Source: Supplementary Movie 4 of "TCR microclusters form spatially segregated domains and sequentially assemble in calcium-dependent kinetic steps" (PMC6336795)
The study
The authors drop living Jurkat T cells (a human T cell line) onto glass coated with anti-CD3 antibody, which triggers the T cell receptor. They film, with TIRF microscopy (only the part of the cell close to the glass is lit), how signalling proteins gather in small clusters at the contact.

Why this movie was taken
It relates cluster proteins to a downstream response, calcium, in one cell being activated at 21 °C. No drug treatment or mutation is mentioned. Three signals are overlaid in a single panel: ZAP70-Apple (a kinase that binds the receptor), GRB2-Halo-JF646 (an adaptor, used as the marker of the LAT signalling complex) and Fluo-4 (a calcium dye, brighter when calcium rises). The legend calls them yellow, magenta and cyan, but the file appears red, green and blue; green is probably Fluo-4, and which of the other two is red or blue is unsure. One frame every 3 s, 60 frames, about 3 min. No clock or scale bar is seen in the frames checked.

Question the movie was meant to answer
When and where does each of the three signals change as the cell meets the coated glass, and how do their timings compare?

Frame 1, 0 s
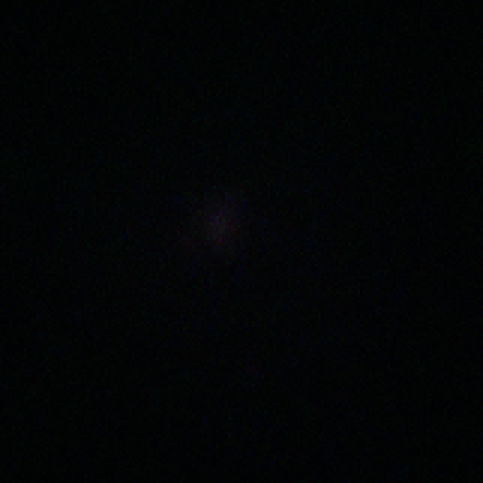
A Jurkat T cell is just making first contact with the antibody-coated glass. The anti-CD3 stands in for antigen: it holds T cell receptors and, in T cells generally, the kinase Lck then phosphorylates their CD3 and zeta tails. ZAP70 docks on those tails, becomes active and phosphorylates the membrane scaffold LAT. GRB2 binds phosphorylated LAT, so its clusters report that LAT complexes have formed. PLCγ1, not labelled here, is recruited to LAT too and makes IP3, which releases calcium from the ER and leads to calcium entry across the plasma membrane; Fluo-4 reports the rise. The movie asks how long each step waits for the one before, at 21 °C, where these enzymes should run slower than at body temperature.

For now the cell appears to touch by only a small patch, probably its lowest point or a few microvilli, where the ZAP70 and GRB2 signals overlap in one very faint spot. That overlap need not mean recruitment, because cytosolic protein entering the TIRF-lit layer would look the same, and no separate clusters are resolved. Fluo-4 barely exceeds background, so there is no sign of a calcium rise, although so little of the cell is lit that its resting level cannot be judged.

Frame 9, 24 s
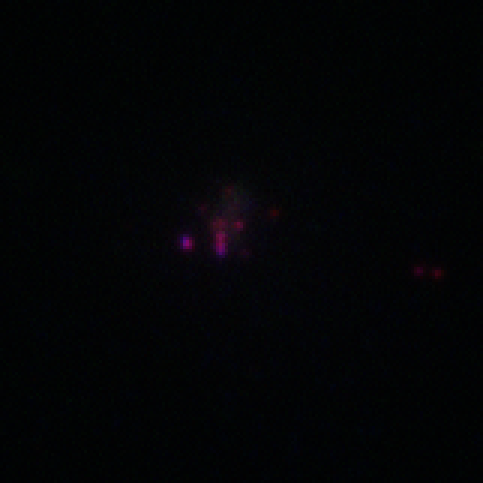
The T cell is now assembling signalling clusters where it touches the antibody, while Fluo-4 shows no clear rise. Separate puncta emerge from about 3 to 9 s and brighten in place over the next 15 s, whereas the diffuse signal around them changes little. That favours recruitment to engaged receptors over cytosol simply entering the lit layer; their fixed positions fit receptors held by immobile anti-CD3.

In the central cluster one protein dominates by 9 s and the second catches up by 21 s, and a newer punctum beside it still carries mostly the first. ZAP70 followed by GRB2 is the likely reading, since LAT must be phosphorylated before GRB2 can bind, but channel identity is inferred from that expected order, so this cannot test it independently. The neighbouring cluster carries both almost from the start, so any lag varies or is too short to resolve here. Two distant puncta, faint at 9 s, are probably separate contacts, perhaps microvilli of the same cell. Too few LAT complexes may have formed so far to trigger calcium release.

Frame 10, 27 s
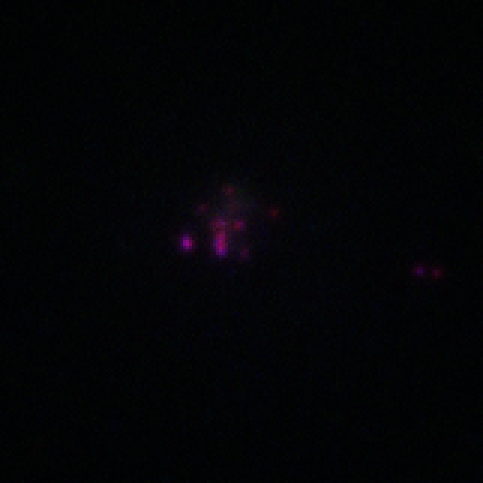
The T cell is probably adding LAT complexes at receptor clusters that formed earlier, with each contact keeping its own timing. One of the two distant puncta, first seen at about 9 s, shifts from mostly the presumed ZAP70 signal toward the presumed GRB2 signal, while its partner stays ZAP70-rich. A small punctum beside the central cluster also brightens in both signals, and the others around the contact edge remain mainly ZAP70. Neighbours at different stages fit local control: ZAP70 held at a receptor cluster phosphorylates nearby LAT, and GRB2 binds once enough sites are ready. The distant site's delay would be roughly 18 s, but this is one 3 s step in dim spots, so later frames must confirm it.

The large clusters stay in place with little change, and the contact has not visibly spread. Fluo-4 still shows no rise, so GRB2-containing clusters already precede any detectable calcium response in the lit layer.

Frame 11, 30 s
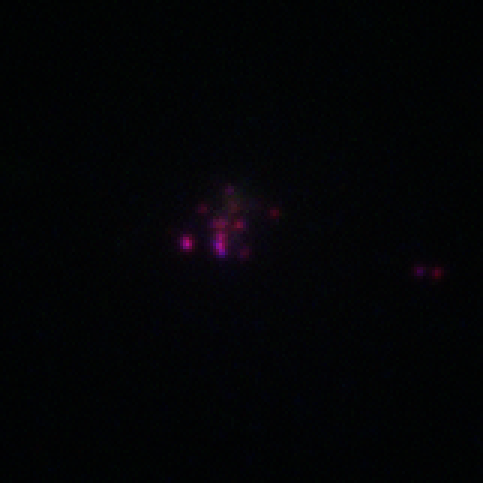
The T cell keeps the same set of receptor contacts, and the balance of ZAP70 and GRB2 within them still differs from site to site. The distant punctum that turned GRB2-rich at 27 s keeps its GRB2 while its partner stays ZAP70-rich, which supports the delayed LAT assembly proposed there. The punctum at the top of the contact now clearly gains GRB2, about threefold in one step, with little change in ZAP70. The small puncta beside the central cluster hold roughly the GRB2 they had at 27 s but add more ZAP70, so they look ZAP70-rich again without having lost their LAT complexes.

The central cluster is most GRB2-rich at its lower end and more ZAP70-rich above. The two signals are otherwise well aligned across the contact, so misregistration is an unlikely cause; two touching clusters at different stages remain possible. LAT complexes could also be assembling beside the receptors rather than exactly on them, as super-resolution work describes, with LAT and its adaptors next to a ZAP70-containing receptor domain [PMC7870797]. Fluo-4 shows no clear rise, so any calcium response still lags behind visible GRB2 recruitment.

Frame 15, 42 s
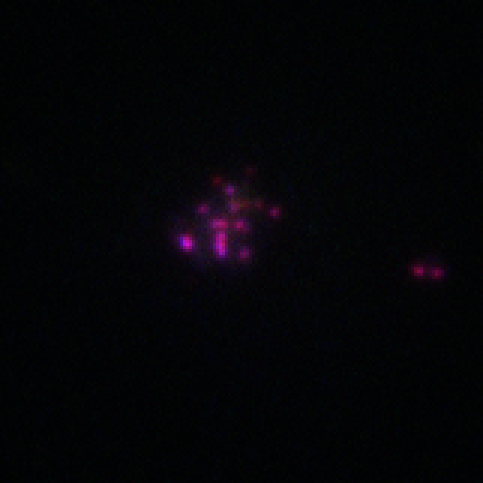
The T cell is recruiting GRB2 to receptor contacts that were mainly ZAP70-rich and engaging new receptors just beyond them. Several small puncta around the contact brighten in place and gain the presumed GRB2 signal between 30 and 42 s, while new, very faint puncta at the upper edge carry almost only the presumed ZAP70 signal. This repeated order strengthens the case for a delay of several seconds or more at each site, probably while ZAP70 phosphorylates enough LAT to hold GRB2. Single 3 s steps still flicker: the right-edge punctum looks most GRB2-rich at 39 s, then less so.

The distant punctum keeps the GRB2 it gained at 27 s, but its ZAP70 more than doubles between 30 and 42 s, so it now resembles its partner. ZAP70 can thus go on accumulating after LAT complexes form, and a changing balance need not mean loss of either protein. The lower end of the central cluster stays the more GRB2-rich.

Fluo-4 is still a faint haze. It widens and brightens slightly as the contact broadens, while the dim out-of-focus glow of the cell body above stays unchanged, so this is probably more cytosol reaching the glass rather than a calcium rise.

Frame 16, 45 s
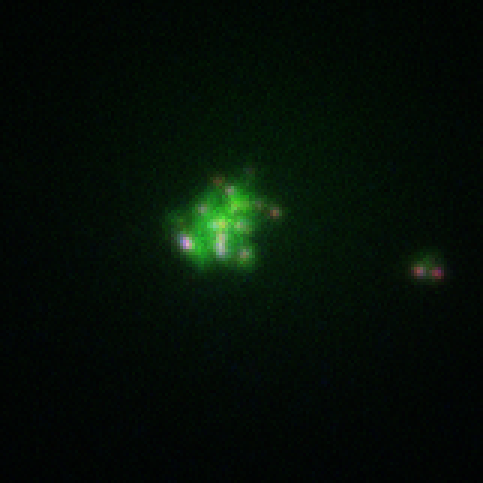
The T cell now fires its calcium response: between 42 and 45 s, Fluo-4 in the contact rises about tenfold. The out-of-focus glow of the cell body around and above the contact rises by a similar factor in the same step, so calcium goes up through the cell and not just at the glass. ZAP70 and GRB2 puncta stay in place with no matching surge, so new membrane entering the lit layer is an unlikely cause. Calcium therefore follows the first clusters by roughly 35 to 40 s, and GRB2's catch-up in the central cluster by about 24 s.

Such a sharp onset after gradual cluster growth suggests a threshold. IP3 made by PLCγ1 probably built up until ER channels opened, which calcium itself helps to open; store release and entry cannot be separated here. Fluo-4 fills the whole contact but is modestly brighter at the clusters than between them, probably because the membrane sits closest to the glass there; 3 s is too coarse to tell that from local calcium or to find the origin. A weaker, simultaneous rise at the distant pair supports its belonging to the same cell.

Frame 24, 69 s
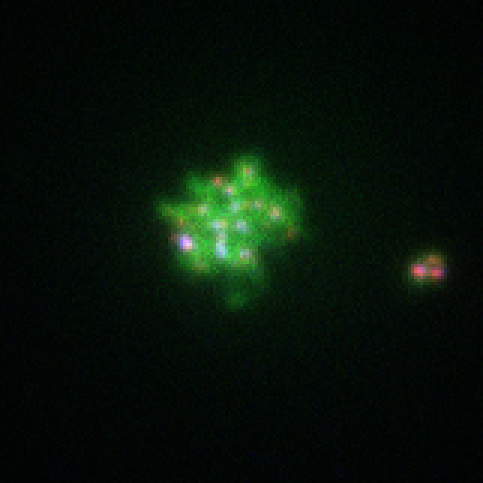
The T cell now spreads over the antibody while its calcium stays high. Fluo-4 remains strong in the original contact through 69 s, so the jump at 45 s was not a brief spike. Calcium entry following store release probably sustains it, though the two cannot be separated here. Lobes extend gradually, most clearly from about 54 s, and the newest holds Fluo-4 without clear puncta, so membrane probably nears the glass before many receptors engage. Actin polymerisation downstream of LAT usually drives such spreading in T cells; coming after calcium does not show that calcium causes it.

New or strengthening puncta near the expanding edge carry mainly the presumed ZAP70 signal, while several older interior ones look richer in GRB2. This again fits ZAP70 acting first, with the contact's edge younger than its centre. Older clusters hardly move, as expected on immobile anti-CD3. The distant contact brightens in ZAP70 and gains a third, ZAP70-rich punctum, so receptor engagement continues there too.

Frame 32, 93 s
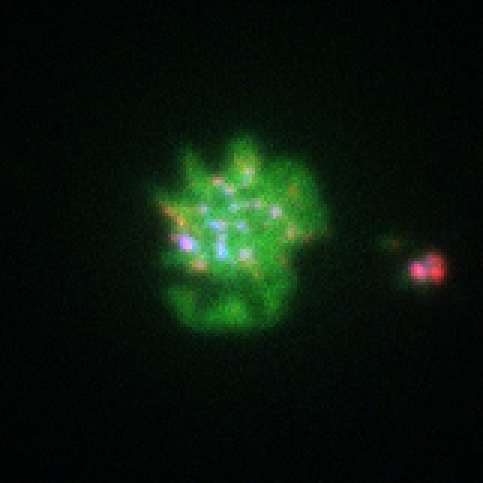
The T cell is turning a patchy contact into a broad lamella. On the lower side, separate Fluo-4-filled patches grow from about 72 s and merge into a smooth front by 90 s, leaving a darker strip behind, where the membrane probably still arches above the lit layer. The front thus touches down ahead of the membrane behind it, as an actin-driven lamella could do. The right side advances as a rounded sheet, while the upper-left margin keeps narrow projections.

Receptor engagement follows touchdown closely but builds slowly. ZAP70 puncta emerge in the right sheet from about 78 to 84 s, and faint ones appear in the lower lobe over about the same time, on the very patches that landed first. A further faint ZAP70 punctum with a little Fluo-4 appears from about 81 s just short of the distant contact.

Central clusters stay put and become more GRB2-rich, mainly because GRB2 is still rising to about 81 s while ZAP70 has levelled off and begun to fall slightly. The distant contact stays much more ZAP70-rich: two of its puncta gain ZAP70 strongly and GRB2 only slowly, so GRB2 enrichment need not follow at the pace seen centrally. Its Fluo-4 dips only slightly and calcium signal in the main contact stays high.

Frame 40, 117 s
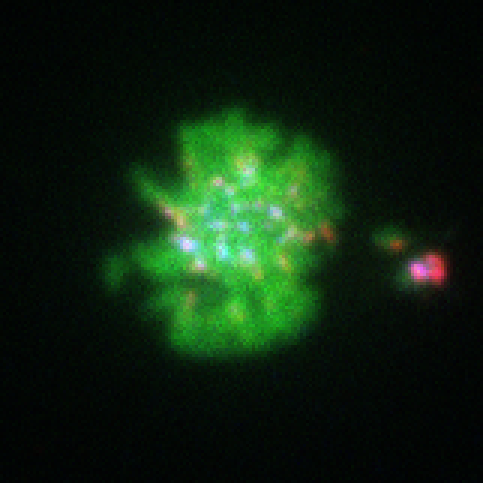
The T cell keeps spreading on nearly all sides with calcium still high, and receptor engagement trails the advancing membrane, with ZAP70 puncta typically becoming clear some 15 to 20 s after Fluo-4 arrives at a spot. Along the upper margin the gaps between narrow projections fill by about 108 to 114 s, forming one broad lobe, as if a sheet pushed by branched actin webbed the spikes together. On the left a thin projection lengthens beyond its ZAP70-rich base, and a separate Fluo-4 patch without clear puncta touches down from about 105 s. The small touchdown between the main and distant contacts strengthens in both Fluo-4 and ZAP70.

On the right, puncta line up by age: the outermost, first visible at about 90 s, is ZAP70-rich, while the innermost is more mixed. The lower lobe now holds several distinct puncta, nearly all ZAP70-rich. This supports ZAP70 before GRB2 at each new site, within the assumed channel identities.

The oldest central clusters are past their peak. ZAP70 has been falling since about 75 s and GRB2 since about 85 to 90 s, while ZAP70 at the distant puncta holds better, so bleaching alone is unlikely. Fluo-4 brightens modestly across the centre, perhaps from closer adhesion rather than more calcium.

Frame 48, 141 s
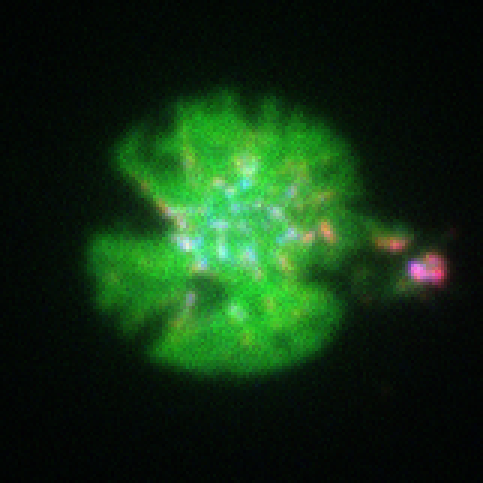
The T cell is joining its separate contacts into one nearly continuous footprint while calcium stays high. On the left, the isolated Fluo-4 patch merges with its neighbour by about 129 s and widens into a broad lobe. A curved rim then links the upper-left projection to the upper lobe by 138 to 141 s, enclosing a darker area where the membrane probably has not yet come down. On the right, the lamella reaches toward the distant contact, and faint Fluo-4 bridges the gap from about 126 to 132 s, the best support yet that both belong to one cell.

Two puncta in the lower lobe, previously ZAP70-rich, gain GRB2 from about 120 to 130 s, so LAT complexes probably form there too. The distant contact becomes less ZAP70-dominated, suggesting delayed rather than absent recruitment. The outer right punctum remains ZAP70-rich about 50 s after appearing, though its GRB2 creeps up.

GRB2 thus comes later at sites formed after the calcium rise: typically about 25 to 30 s behind ZAP70, against about 10 s at the first clusters. Other work on these microclusters likewise reports negligible lags before the calcium flux and longer ones after it, and proposes that calcium slows recruitment [PMC7870797]. Here the later sites are also more peripheral, so calcium's role is not tested. Meanwhile the oldest central clusters keep dimming, GRB2 fastest.

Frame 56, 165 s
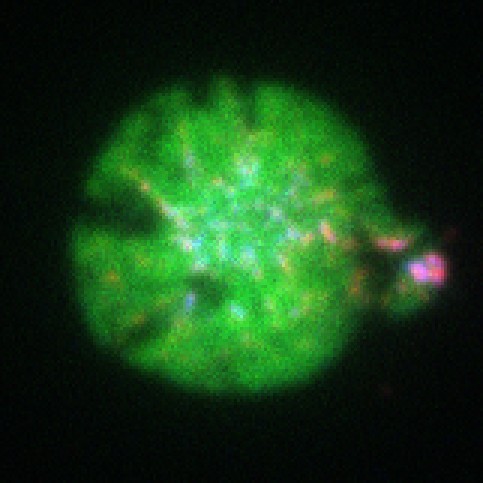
The T cell is rounding its footprint into a nearly complete disc while calcium stays high, two minutes after the jump at 45 s. The lower-right gap fills by about 153 to 156 s and the upper-left rim thickens into a lobe. The outer edge at the lower left closes over a darker strip, again suggesting that the leading edge lands before the membrane behind it. Fluo-4 now joins the main contact to the distant one along their upper side, making a single cell very likely.

Receptor engagement follows this spreading: ZAP70-rich puncta emerge in the newly covered gap toward the distant contact, clearest from about 156 s, and others strengthen in the left and upper-right sheets. The punctum beside the lower dark patch crosses from ZAP70-rich to GRB2-rich at about 144 s and stays so. The outer right punctum stays ZAP70-rich more than 70 s after appearing, but its GRB2 has climbed to about half of its ZAP70, so it is slow rather than stalled.

In the centre, the first clusters have lost nearly half of their peak GRB2 and about a third of their ZAP70 without shifting position, while diffuse signal between them remains. LAT complexes there are probably coming apart or spreading out of the clusters, as c-Cbl-marked disassembly does elsewhere [PMC7870797], though c-Cbl is not seen here.

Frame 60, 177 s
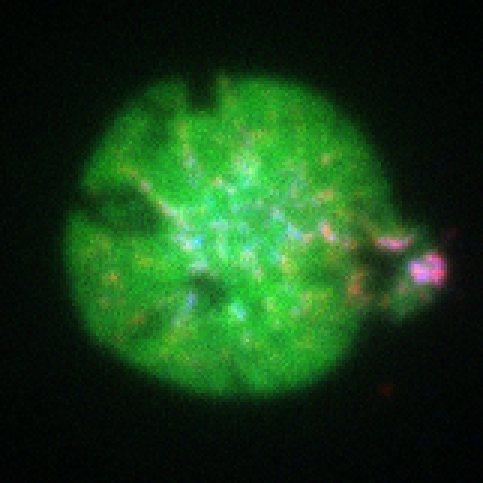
The T cell is now mostly closing gaps in a contact that has nearly finished its rapid spreading; its area grows by only about 6% from 165 to 177 s. The right-hand cleft in the upper margin fills by about 174 s, the lower-left dark strip narrows, and faint Fluo-4 spreads into the left cleft from about 171 s, probably as arched membrane settles toward the glass. The neighbouring upper cleft and the dark patch below the centre persist, so closure is local.

Along the left cleft, a fixed row of puncta runs from mixed or GRB2-rich near the centre to ZAP70-rich near the edge, marking the projection that crossed here earlier, with younger sites farther out. The same gradient now covers the cell: ZAP70 puncta reach almost to the rim, whereas GRB2 puncta stay mostly central and hardly any of the outermost sites has one. The companion film of the same study, with TCRζ and GRB2 labelled, shows the same layout, which supports the channel assignment.

Fluo-4 stays high 132 s after its jump, which suggests continued calcium entry. In this cell, ZAP70 and GRB2 clusters formed locally and at uneven rates, GRB2 later at sites formed after the calcium rise, whereas calcium rose once, abruptly and cell-wide, before most of the spreading.

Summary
Anti-CD3 on the glass engages T cell receptors. In T cells generally, ZAP70 docks on them and phosphorylates LAT, GRB2 binds LAT, and PLCγ1 made active at LAT triggers calcium release. This Jurkat cell touched down through one faint patch at 0 s. Fixed puncta appeared from about 3 to 9 s, mostly carrying the presumed ZAP70 signal at first, and several gained the presumed GRB2 signal by 21 to 42 s. Fluo-4 stayed near background until 42 s, then rose about tenfold across the contact by 45 s, together with the glow of the cell body above, and remained high to 177 s, probably through continued calcium entry. The cell spread mainly afterwards, its footprint growing roughly sevenfold: lobes were clear from about 54 s, a broad lamella formed by 93 s, and a nearly complete disc, joined to the distant contact, by 165 s. New puncta under the spreading membrane were mainly ZAP70-rich. The first central clusters became GRB2-rich up to about 80 to 90 s and then dimmed in place, GRB2 more than ZAP70. Clusters hardly moved, as expected on immobile antibody.

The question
The movie answers this largely. Calcium timing is clear: clusters carrying both proteins are present by 24 to 30 s, whereas Fluo-4 rises between 42 and 45 s, roughly 35 to 40 s after the first puncta and about 24 s after GRB2 caught up centrally. ZAP70 and GRB2 change locally, at fixed sites; calcium rises throughout the cell. GRB2 follows ZAP70 by about 10 s at sites formed before the calcium rise, and by about 25 to 30 s at those formed after it; many outer sites gain no visible GRB2 punctum before the film ends. Channels were assigned from the expected order, but the companion film with labelled TCRζ and GRB2 shows the same central GRB2 and edge-reaching receptor clusters, which supports them. One cell, filmed every 3 s, cannot show causation or calcium's origin.

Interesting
First, calcium fired when only about 15 ZAP70 puncta, about 11 with GRB2, were visible, before most spreading. A few LAT complexes may suffice to cross an IP3 threshold. The timing is firm, the threshold a guess. Counting GRB2 clusters at calcium onset in many cells, at varied antibody densities, with faster imaging and PLCγ1 inhibition, would test it.

Second, the ZAP70-to-GRB2 delay lengthened after the calcium rise; the outer right punctum stayed ZAP70-rich for nearly 90 s while slowly gaining GRB2. Other work reports negligible lags before calcium flux and longer ones after, and proposes that calcium slows recruitment as negative feedback [PMC7870797]. The difference is firm in this cell, but later sites are also more peripheral, so LAT supply or phosphatases could contribute. Comparing lags in cells with calcium buffered or raised would help.

Third, the oldest central clusters lost nearly half of their peak GRB2 and about a third of their ZAP70 while one distant site held its ZAP70, so bleaching alone is unlikely. LAT complexes may be disassembling or dispersing; the dimming is measured, the cause a guess. Labelled c-Cbl or LAT would test it.

Fourth, the leading edge seemed to land ahead of the membrane behind it, leaving dark gaps, and puncta rows followed former projections. Projections may seed receptor engagement before the sheet fills in. I am fairly sure of the pattern; membrane and actin labels, interference reflection imaging and Arp2/3 inhibition could test the mechanism.

